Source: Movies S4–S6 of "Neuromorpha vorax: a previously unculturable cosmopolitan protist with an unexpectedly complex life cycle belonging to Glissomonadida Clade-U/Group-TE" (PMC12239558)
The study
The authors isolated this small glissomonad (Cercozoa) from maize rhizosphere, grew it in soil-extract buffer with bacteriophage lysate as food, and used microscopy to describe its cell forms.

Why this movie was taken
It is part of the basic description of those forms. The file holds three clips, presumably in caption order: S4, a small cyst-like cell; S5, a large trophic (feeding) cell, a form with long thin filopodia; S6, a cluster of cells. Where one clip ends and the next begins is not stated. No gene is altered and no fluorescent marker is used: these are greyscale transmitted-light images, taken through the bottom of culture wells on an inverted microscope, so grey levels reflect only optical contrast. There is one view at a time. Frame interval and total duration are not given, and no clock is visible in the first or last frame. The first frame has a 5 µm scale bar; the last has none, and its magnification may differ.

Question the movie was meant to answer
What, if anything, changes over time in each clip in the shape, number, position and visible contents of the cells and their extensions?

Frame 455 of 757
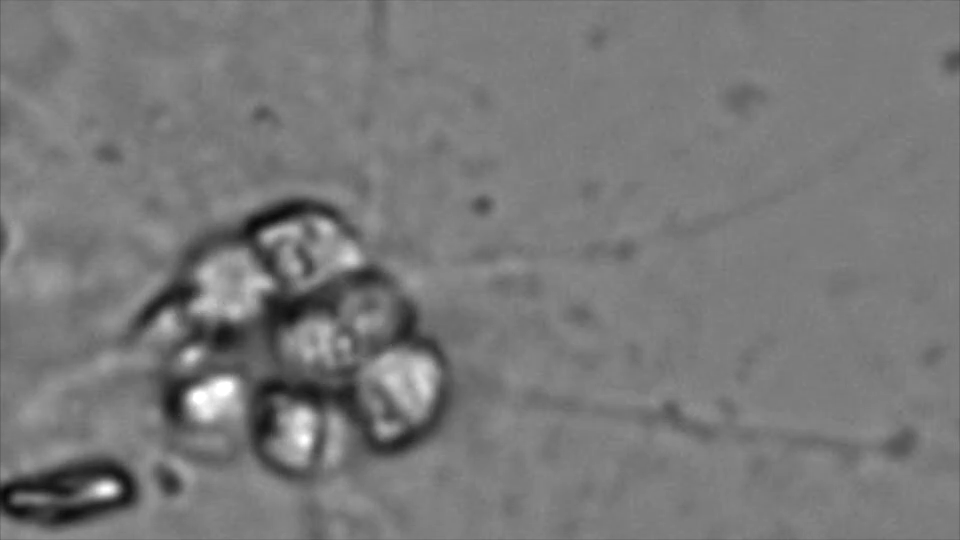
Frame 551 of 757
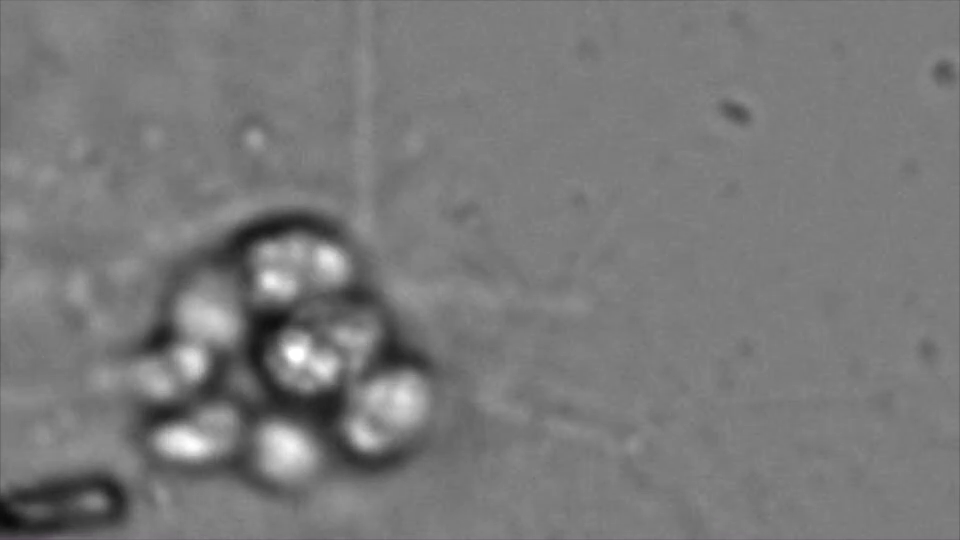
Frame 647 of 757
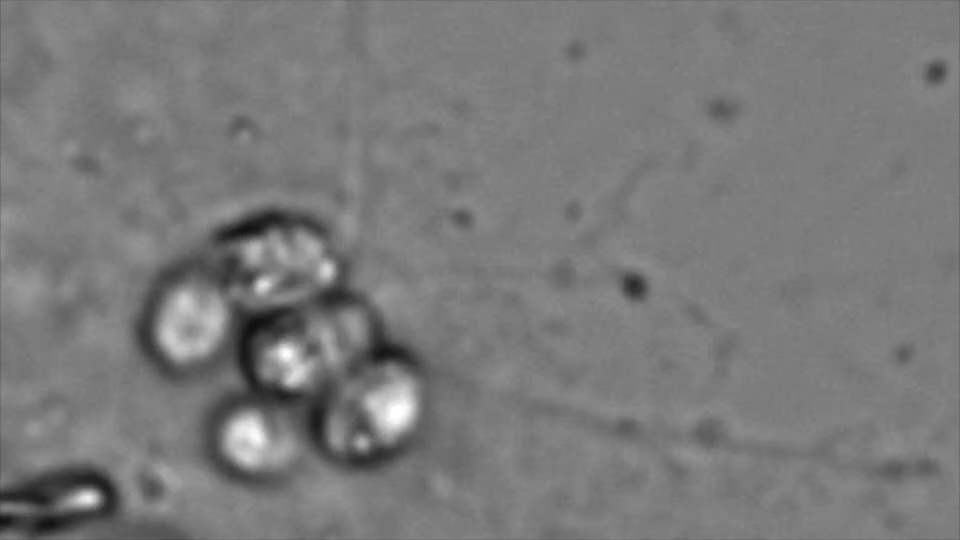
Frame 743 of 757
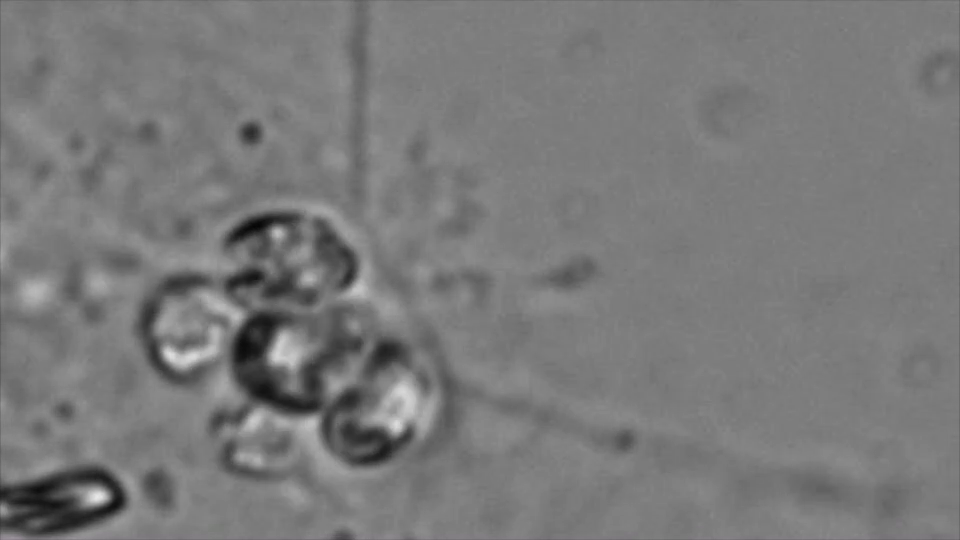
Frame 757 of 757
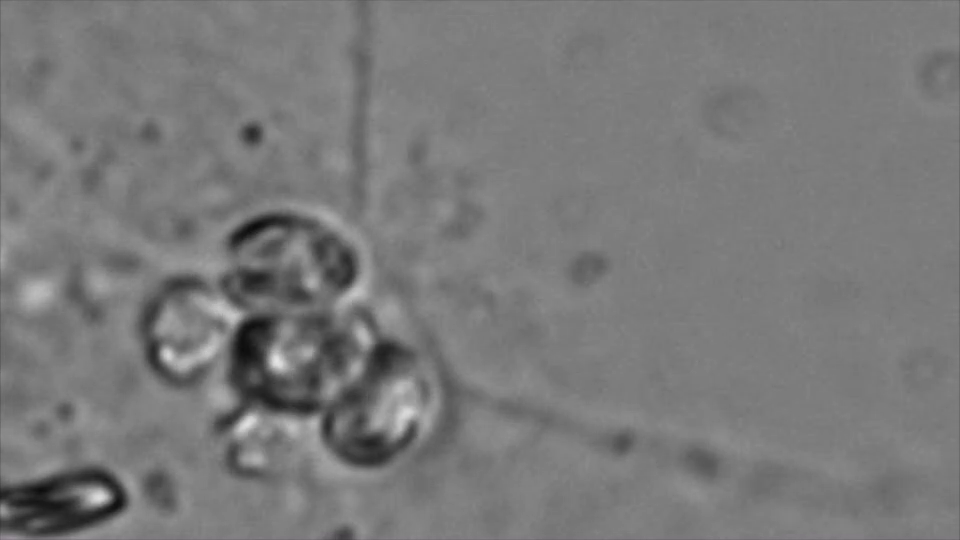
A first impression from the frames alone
Successive thickenings travel inward and pass a fixed knot, and some may be moving branch points. Seen: separate swellings occupy the outer part around frames 692, 713, 735 and 757 and move toward the cells while the knot stays. At frame 713 the swelling is triangular with apparent strands diverging outward. Inference: besides cargo on retrograde flow or membrane swellings, a fork whose two strands zip together would move inward as a thickening. Repeated arrival a few minutes apart (if playback is about 30 frames per second) could also reflect repeated tip collapse and regrowth.

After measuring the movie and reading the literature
Filopodium swellings move one way, towards the cells
On one long thread of a soil protist, four of four tracked lumps slide towards the cells and at least one appears to get past a nearly fixed knot, but whether they are reeled-in side threads, flowing material or moving forks is untested.

The filopodia of Neuromorpha vorax are long, branched threads. In clip S6 one thread leaving a cell cluster carries a nearly fixed dark knot, and the first reader saw lumps moving inward past it.

What cannot be settled comes first. No label identifies the lumps, the thread's end is out of view, and S6 has no scale bar. The only automatic test for forked lumps found three arms in 0 of 33 frames, but it also missed a side strand visible by eye, so it neither supports nor excludes forks.

The inward motion is there. Four of four tracked lumps moved towards the cells at 7-12 pixels per file frame. Correlation at longer lags was inward on the thread and less one-sided beside it. Against an off-shaft null, only two of the four (B and C) stand above every control. At frames 405-470 the correlation was not one-sided, though the line search favoured inward.

Passage of the knot is weaker than I first wrote. Three lumps reach it. One is followed to the knot and continues as a faint spindle, one probably does, and one is lost. One control band on the inner side scored above the signal. The knot was itself dragged about 20 pixels as the largest lump arrived.

The zippering idea has the direction wrong: zipping two outer strands lengthens the shared stem and moves the fork outward. Moving forks do exist here. In S5, by eye, two forks on one filopodium slide inward about 15 pixels as their daughters lengthen, while a fork on another barely moves. Main-tip collapse is unlikely: the thread is detectable outward of the lump in 33 of 35 frames, and the same test recognises true collapse in S3.

Two explanations remain about equal. Collapsed side threads or bundle strands may be reeled in: lumps become triangular or hooked and show side strands in three frames, and a retracting S3 hook looks similar. However, the one lump that resolved into a branch stayed in place. Alternatively the lumps are granules or membrane swellings on inward flow; S5 beads also move inward at short lags, apparently more slowly.

The paper already reports enlarged regions and granules moving in both directions. Related motion is known in another cercozoan, animal filopodia and axons. What remains new is narrow: measured inward traffic on one filopodium, with one clear and one probable passage of a knot.

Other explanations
1. Granules, membrane varicosities or other material on inward flow (about 40%, no worse than the best guess). For: the paper describes moving enlarged regions and granules; S5 beads move inward; a swelling continuing as a faint spindle inside the knot suits a deformable load. Against: S5 beads are small and slow (about 0.016 um/s, rough); S6 lumps change shape and carry strands.
2. Moving fork (about 10%). For: by eye, two forks on one S5 filopodium slide inward about 15 px (about 2.4 um) over frames 237-357. Against: the left S5 fork barely moves; ring test 0 of 33, weak. Direction: zipping two outer strands lengthens the stem and moves a fork outward, so inward motion means unzipping or dragging the fork; S5 daughters lengthen. Zippering as the reader described is not supported.
3. Main tip collapse and regrowth (about 5%). Against: shaft visible outward of the lump in 33 of 35 frames at the 95% level; the same method detects S3 collapse (outer contrast from about 5 to 0.3). The S6 tip is out of view.
4. Drift, focus or splice (about 5%). Against: knot near x 625, rod drift 1-2 px, no splice in S6. Focus changes near 640-660, and defocus may shape the lumps.

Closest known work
Nearest: PMC12239558 (source, passages opened): enlarged regions moving along these same filopodia, both ways. Left as new: four inward tracks on one filopodium, a nearly fixed knot with one clear and one probable passage, and two S5 forks drifting inward.
PMC3514243 (Reticulamoeba, passages opened): bidirectional granules on branched cercozoan reticulopodia; two-way and granular.
PMC8960877 (passages opened): beads carried inward on animal filopodia at 150 +/- 131 nm/s, plus helical buckles; similar direction and, on rough scales, speed; different cells.
PMC5478281 (passages opened): axon fork vertices move 0.3-2 um/min by zipping or unzipping; S5 forks about 0.7 um/min (rough) fall in that range, S6 lumps (about 4-7) do not.
PMC2910478 (passages opened): lateral filopodia move towards the cell body; vertebrate lamellipodia.
PMC6133090: abstract opening seen only, not opened.

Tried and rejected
My first draft said three swellings (A, B, C) pass the knot; rechecking leaves one clear, one probable, one not followed. Fork detection by ring crossings: 0 of 33 with three arms, insensitive. Tip collapse: shaft contrast with S3 as positive control. Drift and focus: rod, particles, off-shaft bands; one inner null band scored higher than the signal (11.8 against 7.5) and may contain other structures. Frames 405-470 gave no clear asymmetry in the correlation (two kept frames: 0.21 in, 0.22 out) although the line search there favoured inward (7.7 against 4.7). Frames 471-620 are in another focus and were not used. S5 64-frame lags gave +2, 0 and +20 px on three of four paths, probably matches to neighbouring beads.

